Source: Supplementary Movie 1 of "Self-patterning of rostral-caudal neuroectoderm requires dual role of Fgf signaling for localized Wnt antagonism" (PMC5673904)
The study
The authors grow mouse ESCs as floating three-dimensional aggregates (SFEBq culture: about 3000 dissociated cells quickly reaggregated per well in a chemically defined medium without added growth factors), in which the cells turn into neuroectoderm. They use fluorescent reporter lines, live imaging and drugs to study rostral-caudal regional identity and the parts played by Fgf and Wnt signalling.

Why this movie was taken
It is part of the basic description of the culture, with no drug treatment mentioned. The cells carry Rax::GFP (green), a reporter for Rax, a marker of rostral forebrain. One aggregate is shown. Left: differential interference contrast (DIC, grey) merged with GFP; right: GFP alone. For live imaging, aggregates were mounted in collagen I in a glass-bottom dish. The printed clock, apparently hours:minutes, runs from 00:00 to 125:20; the culture day at 00:00 is not stated, nor is the frame interval. No scale bar is seen in the frames supplied.

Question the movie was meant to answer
When and where does Rax::GFP signal appear in the aggregate, and how do its distribution and the aggregate's form change over time?

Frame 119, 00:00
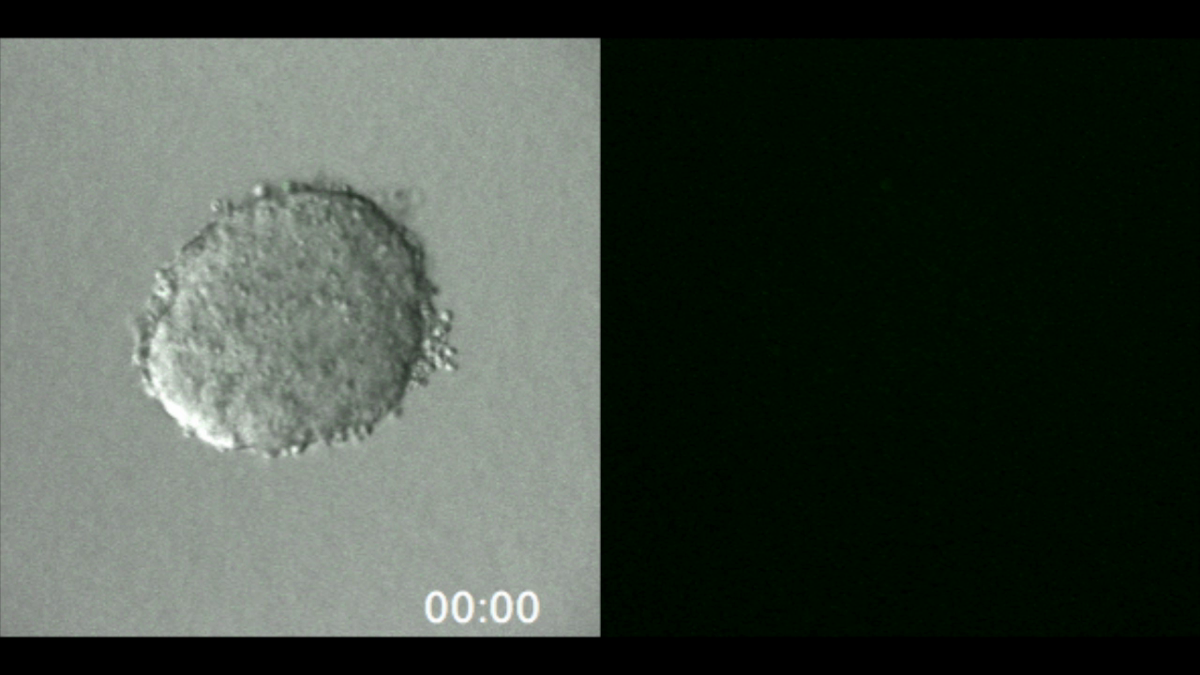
The aggregate is a ball of mouse ESC-derived cells held together by cell adhesion (mainly cadherins in such cultures). The movie's title card places the recording at culture days 1 to 7, so these cells were dissociated and reaggregated only about a day ago. With no added growth factors, they leave pluripotency and, as known from other SFEBq work, become neuroectoderm, a polarised epithelium resembling the early neural plate. Regional identity then depends on signals the cells make themselves: in embryos, Wnt and Fgf generally push neural tissue toward caudal fates, while rostral forebrain forms where caudalising signals stay low. Rax, a homeobox transcription factor of the eye field and hypothalamic primordium, marks that rostral state, so Rax::GFP will show when and where cells adopt it, trailing the gene's activation because GFP must build up and mature. The DIC view lets us relate this fate choice to tissue shape.

At 00:00 the cells have already cohered into one compact, slightly oval mass with a continuous edge and no buds or folds. Small round cells cling to its rim, probably dying or never incorporated. Rax::GFP is essentially at background; one very faint speck near the rim could be autofluorescence of a dying cell. The cells have therefore not detectably switched on the reporter. This early, they are probably still leaving pluripotency, though DIC cannot show that.

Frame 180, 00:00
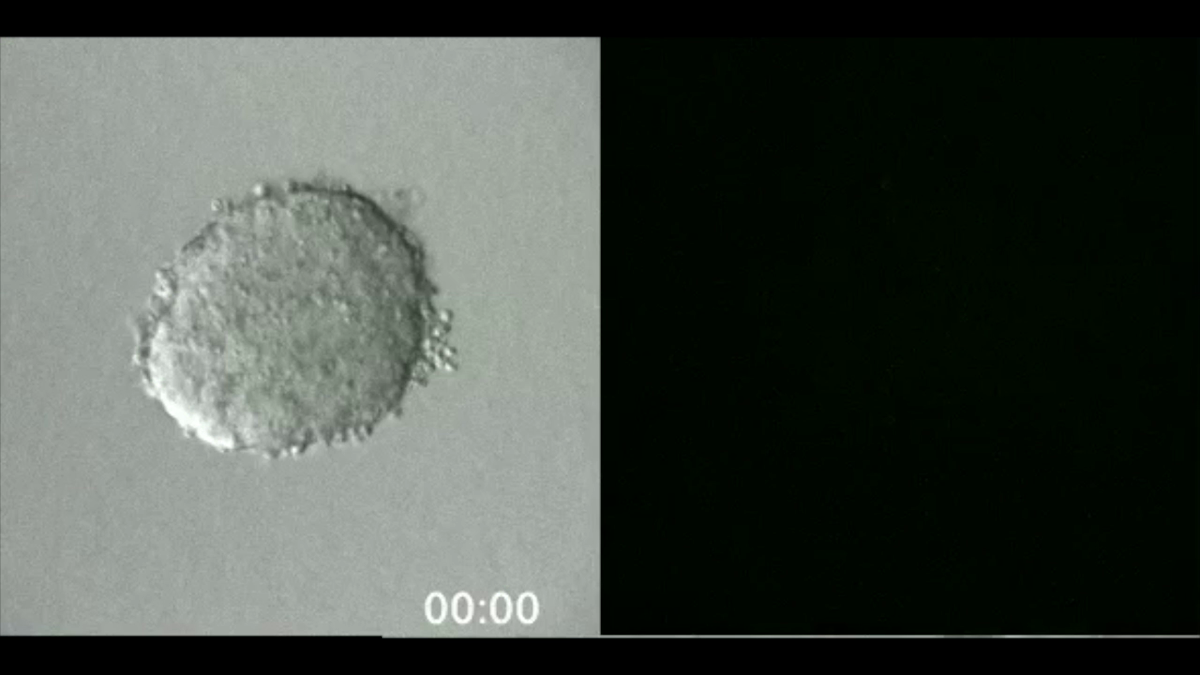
The aggregate has not changed: the clock still reads 00:00, and the outline, surface texture and even the loose round cells at the rim are identical, so this is the same moment held on screen, with no biological time elapsed. The stillness therefore says nothing about how fast the cells divide, rearrange or differentiate.

The Rax::GFP panel becomes slightly darker, but it does so across the whole field, including where there are no cells, so this is a display effect and not reporter loss. The faint rim speck fades with it, so it remains too weak to count as a cell expressing Rax. The baseline stands: a compact, unfolded aggregate whose cells show no detectable Rax::GFP.

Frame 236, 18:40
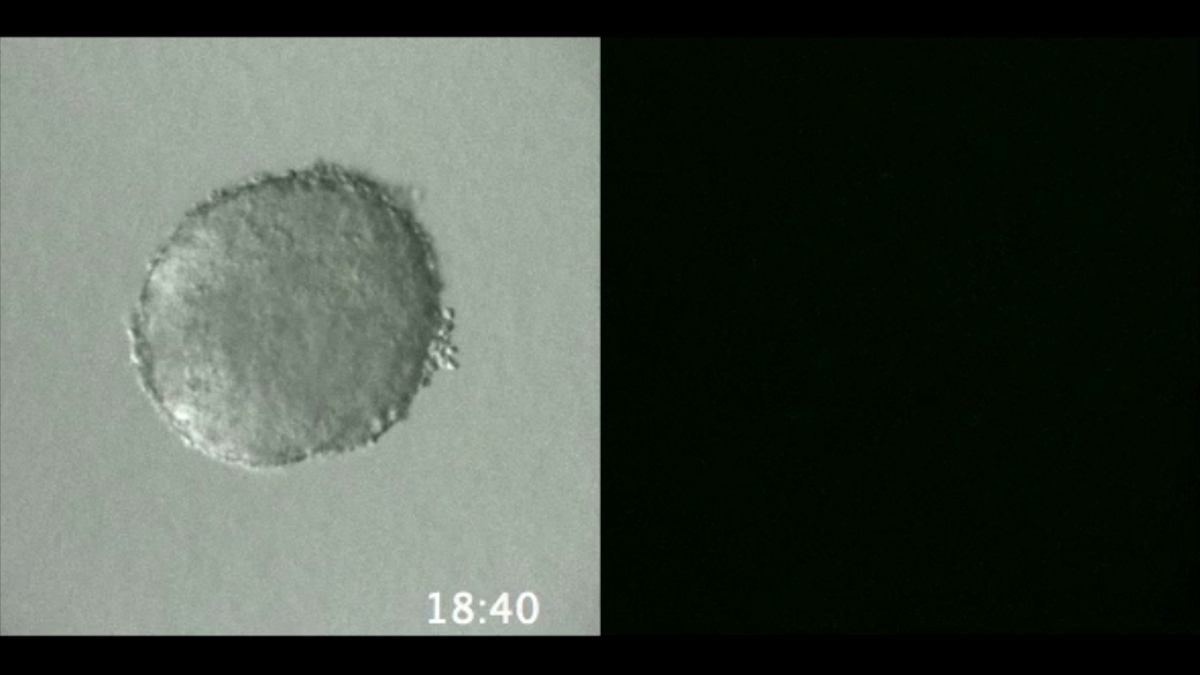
The aggregate is growing and rounding up while its cells still show no Rax::GFP. Over 18 h 40 min its diameter increases by roughly a tenth, gradually and on nearly all sides, and the slightly angular oval becomes a smoother, rounder ball. Proliferation probably drives this growth. If the third dimension grew equally, volume rose by only about a third, less than continued ESC-like division would predict, so cell death, tighter packing or slower cycling may offset some of it.

The grainy surface becomes more even and the contour smoother, consistent with cells strengthening their adhesion and beginning to organise as an epithelium. A focus shift as the ball thickens could also soften the texture, and no distinct epithelial layer or lumen is resolved. Many rim cells now lie closer to the expanding surface, but one loose cluster persists outside, so those cells have not been incorporated.

Growth and smoothing thus precede detectable reporter expression here; rostral specification may be absent, or too recent for GFP to show.

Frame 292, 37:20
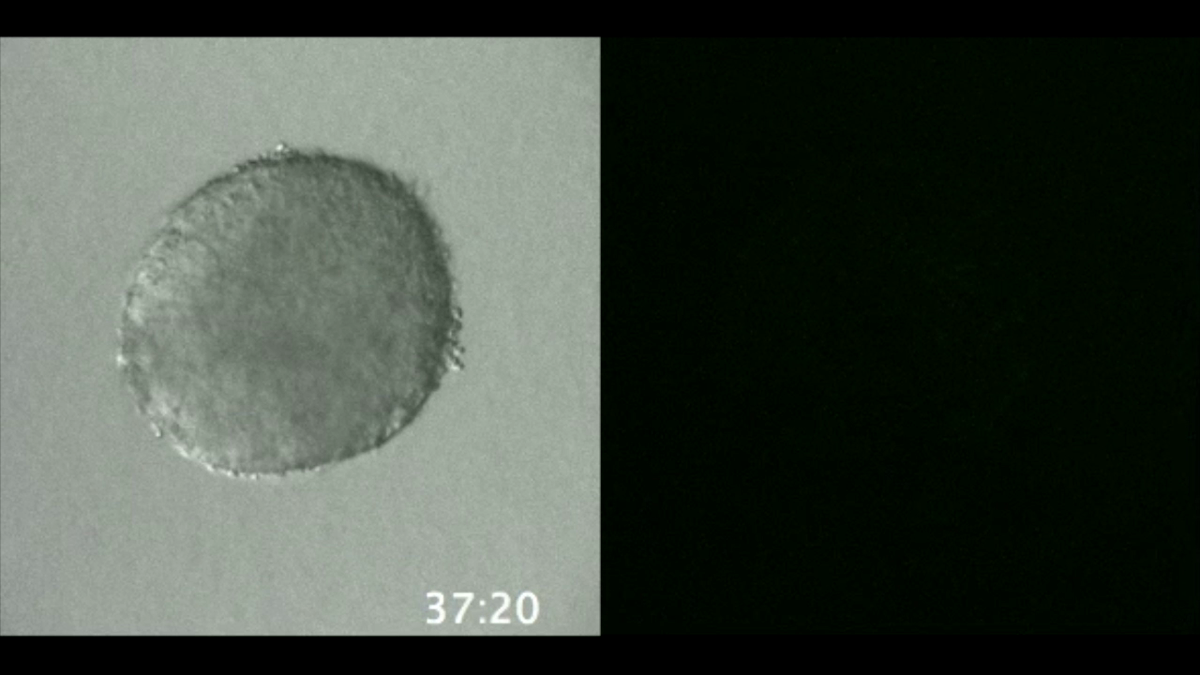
The aggregate keeps growing steadily, and its outer cells are probably organising into a neuroepithelium. Its diameter rises by about 7% in 18 h 40 min, much as in the previous interval. If depth scales too, that is only about a fifth to a quarter more volume, so net growth remains modest for a proliferating tissue.

A coarse, roughly radial texture becomes visible along part of the periphery while the centre darkens. This fits outer cells elongating perpendicular to the surface around a denser, thicker core. In a related SFEBq culture that also contained Matrigel, the surface layer changes form by day 2 and is a polarised epithelium, with laminin outside and N-cadherin inside, by day 4 [PMC4915947]; this aggregate is probably between those stages. DIC shading and focus could contribute, and no distinct boundary or lumen is resolved. The contour stays smooth without buds, so any polarisation has not yet led to folding. The expanding surface closes in on the loose rim cluster, which still shows no sign of joining the tissue.

Rax::GFP shows at most a barely detectable haze with a few specks over one side of the aggregate. These could be the first reporter-expressing cells, autofluorescence or noise; only later brightening there would establish onset.

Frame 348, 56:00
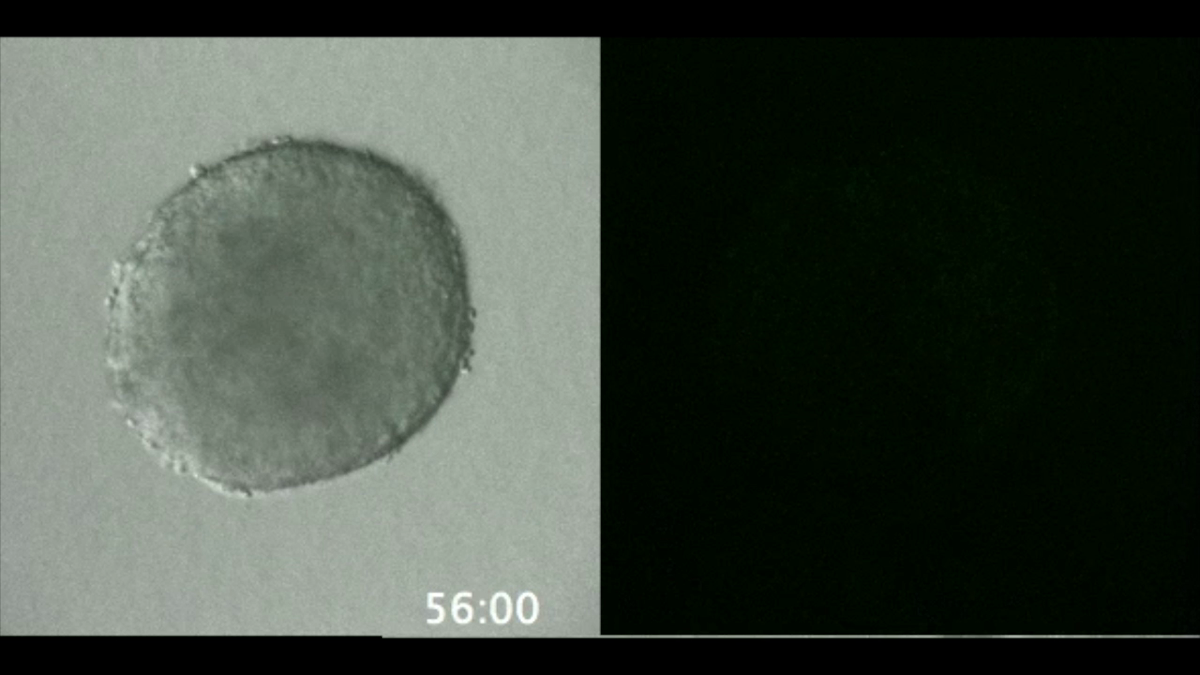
The aggregate's cells still give no convincing Rax::GFP onset, although the tissue now stands out faintly from the background. This haze has risen slowly since about 30:00, follows the outline of the tissue and is strongest over one half, with no sharp rise and little patchiness. A thickening tissue with more autofluorescence would produce that as readily as trace reporter expression, so it cannot be taken as many cells adopting rostral identity. On the flank away from the brightest haze, one small spot just inside the rim is barely above its surroundings at 56:00; only further brightening would make it a first Rax-positive group.

One small patch beneath the rim, near the loose cluster, was clearer. It rose from about 40:00, was brightest between 44:00 and 48:00 and had gone by about 52:40. A few cells may have expressed the reporter briefly, or bright cells may have died or moved out of focus; no lasting domain came from it.

Growth continues at about the same pace: diameter rises another 8%, with no buds. The core darkens and a paler outer band becomes clearer, supporting a peripheral epithelium around a thicker centre. Tissue organisation is thus advancing before any lasting reporter signal.

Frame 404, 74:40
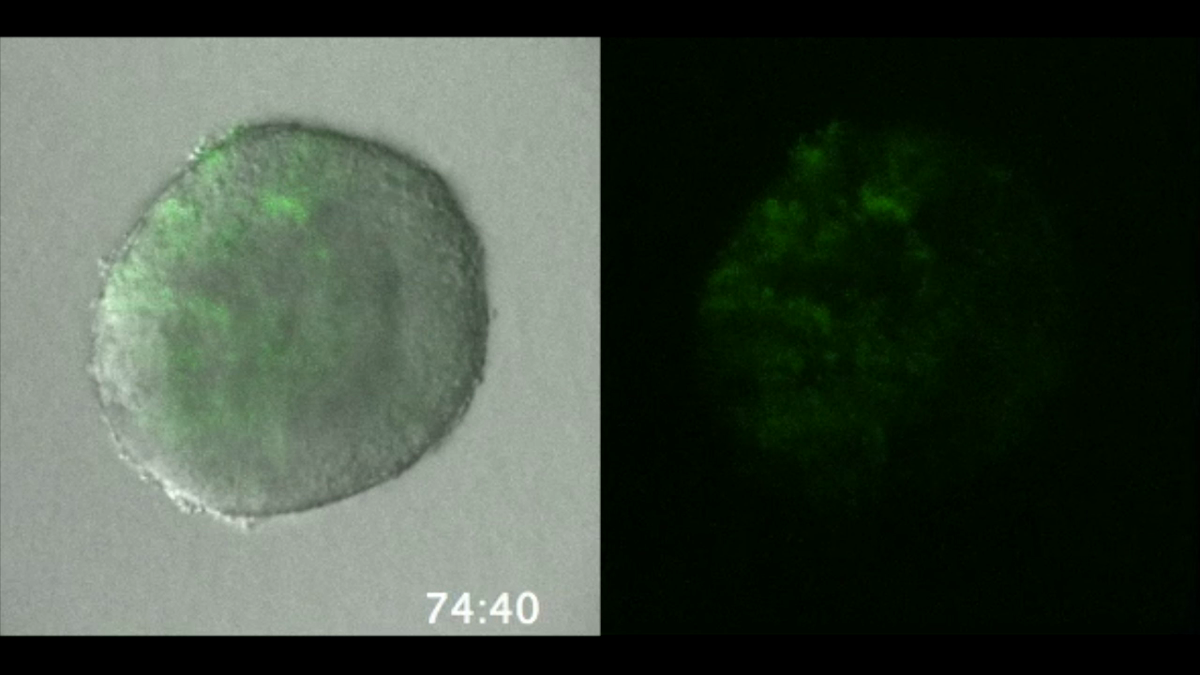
Rax::GFP onset is now clear, and the aggregate has broken symmetry: cells in roughly one half turn the reporter on while the other half stays much dimmer. The spot just inside the rim brightens by 58:40; by 64:00-65:20 separate faint patches appear well away from it, and by 74:40 these have brightened and partly merged. Such distant patches argue against descent from, or migration out of, a single founder group. More likely, many cells on that side reach a permissive state within hours of each other. Lower local Wnt or Fgf activity could be the reason, though neither is measured here; focal depth could exaggerate the contrast between halves. The timing fits a related SFEBq culture, where Rax::GFP first appears faintly at about day 4 [PMC4915947].

The half with the brighter early haze is not the half that switches on, so that haze was probably background rather than a forerunner of the domain.

Diameter rises about 11%, the fastest growth so far, so cells commit while the tissue is still expanding. The contour becomes slightly angular but does not bud, and a dark arc parallel to the reporter-poor rim may mark the epithelium's inner limit.

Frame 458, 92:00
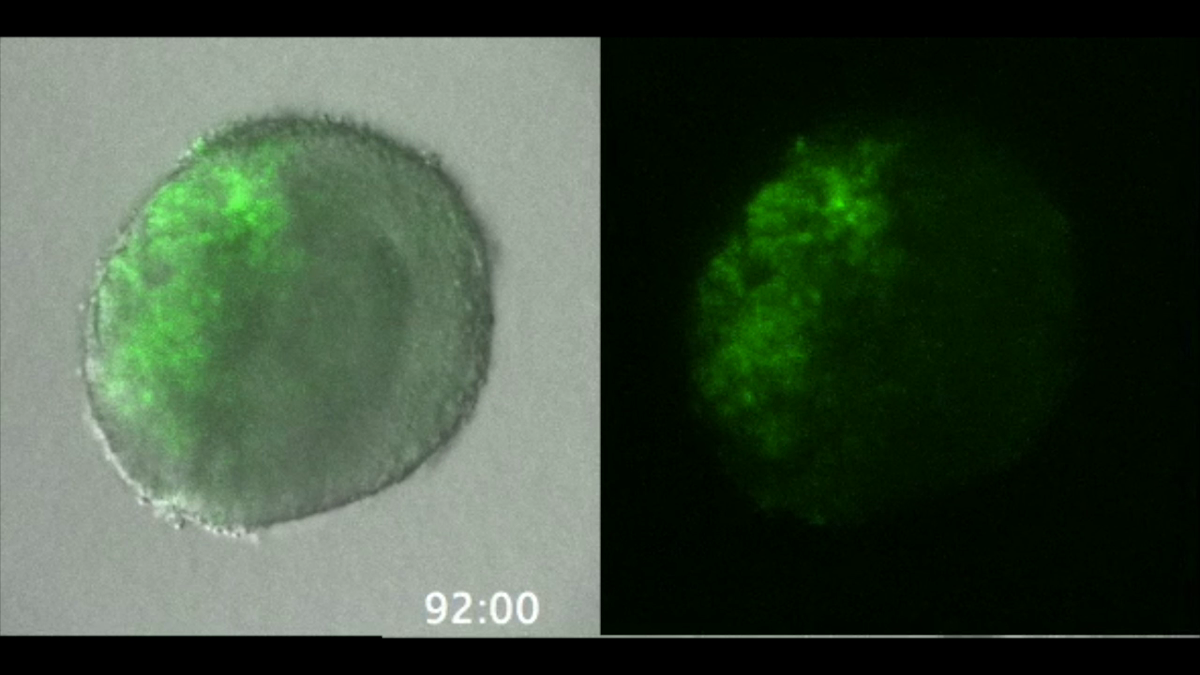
The aggregate's scattered Rax::GFP patches are consolidating into one rostral-like domain on a single flank. Signal in that half climbs without a pause, about 2.6-fold between 74:40 and 92:00. Until about 83:20 the rise is broad and patchy, reaching inward toward the centre; the gain then concentrates near the rim, and by 92:00 the patches form a nearly continuous, mottled crescent with a few dim gaps.

The domain also narrows: along its inner margin signal actually falls from about 84:00, most clearly after 88:00, leaving a sharper inner edge. GFP usually persists after transcription stops, so a loss within hours may reflect cells moving or sorting toward the flank, dilution by division or a focus change, rather than simple Rax shutdown. Flank cells probably sustain Rax where caudalising signals stay low, while others fail to maintain it.

The aggregate's growth slows to less than half its previous rate: diameter rises about 4-5%, more along the long axis than the short, so it becomes slightly more oval. A pale outer band with a distinct inner boundary is now clear inside the reporter-poor rim, strengthening the case for a peripheral epithelium there. Regional identity is therefore sharpening without visible budding.

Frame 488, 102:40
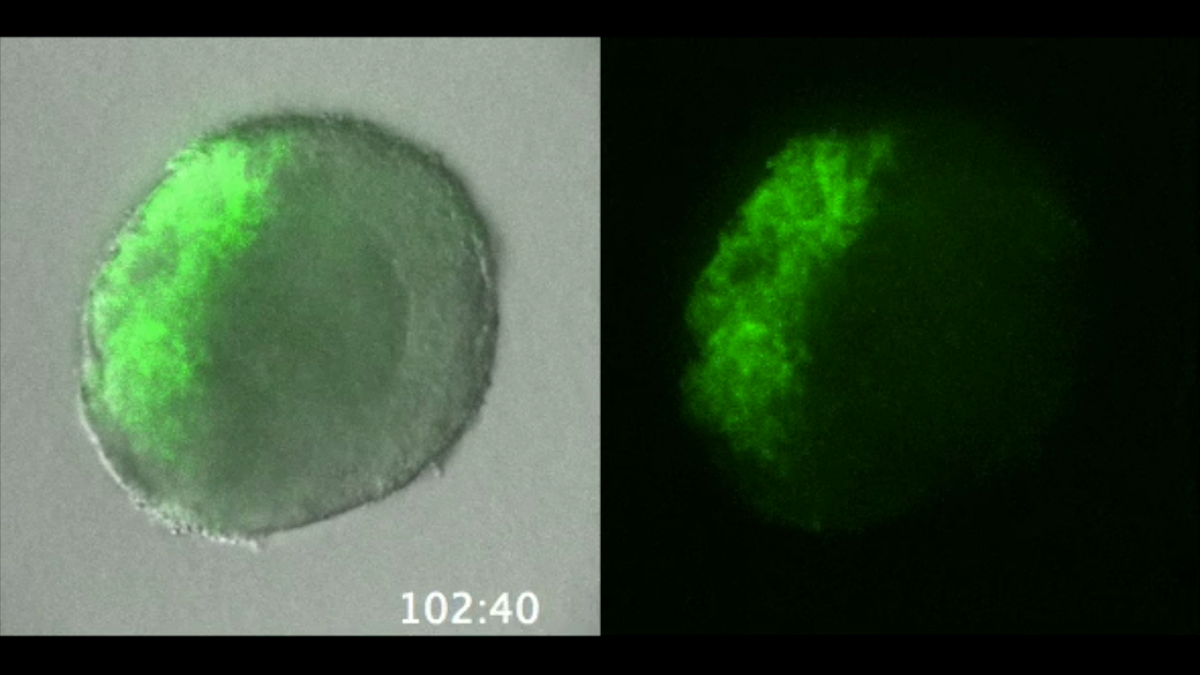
The aggregate's Rax::GFP-positive flank is now deepening its rostral-like state rather than recruiting new territory. Over 10 h 40 min the reporter brightens progressively along the same crescent, while the rest of the tissue stays near background. Stable GFP accumulating in committed cells would produce this rise, so it need not mean Rax transcription is still accelerating. More cells within the crescent switching on probably also contributes, since the mottling becomes denser, although a dim gap in its middle persists.

The inner edge sharpens and shifts slightly toward the rim, as the opposite flank's pale outer band becomes more distinct from the core. Together these suggest that Rax-positive cells occupy one sector of a peripheral epithelium. Fine streaks in part of the domain, some roughly perpendicular to the surface, would fit elongated neuroepithelial cells, but individual cells are not resolved.

Diameter grows only about 2%, with no bud, so reporter intensity rises largely without visible remodelling of the aggregate.

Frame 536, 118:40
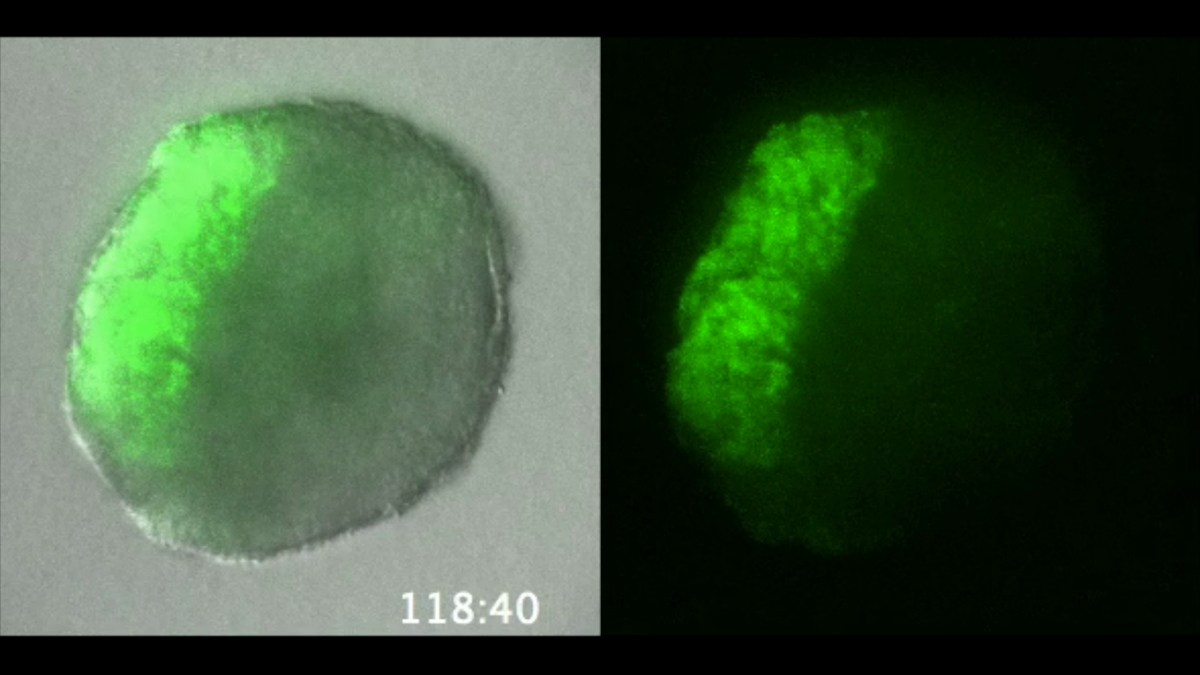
The aggregate's Rax::GFP-positive tissue is now enlarging somewhat faster than the whole while its cells fill in the domain. The round dim gap largely fills by about 111:00 as cells there brighten or positive neighbours move in, although that stretch stays roughly a fifth dimmer than the tissue on either side. The crescent becomes denser and somewhat brighter and keeps a sharp inner edge. It lengthens by about 10-14% over 16 h while aggregate diameter rises about 7%. Rax-positive cells may be dividing or spreading along the surface faster than their neighbours, or cells at the crescent's ends may be crossing the detection limit. Diffuse glow toward the centre rises too, most simply as light from the brighter domain, so the state need not be spreading inward. Stable fates, limited mixing or a persistent signalling difference could each hold that inner edge.

From about 113:20 a narrow dim seam lies where the gap had been, separating two bright lobes, and by 118:40 the outer contour is slightly stepped there. This may be early bending of the Rax-positive epithelium; related tissue given Matrigel and a Wnt agonist forms optic-vesicle-like structures by day 7 [PMC4915947], but no vesicle has formed here.

The inner limit of the opposite pale band blurs, which thickening or focus could explain. Just beneath that rim, short bright streaks join into one fine line, perhaps a thin surface layer parting from the thicker tissue under it.

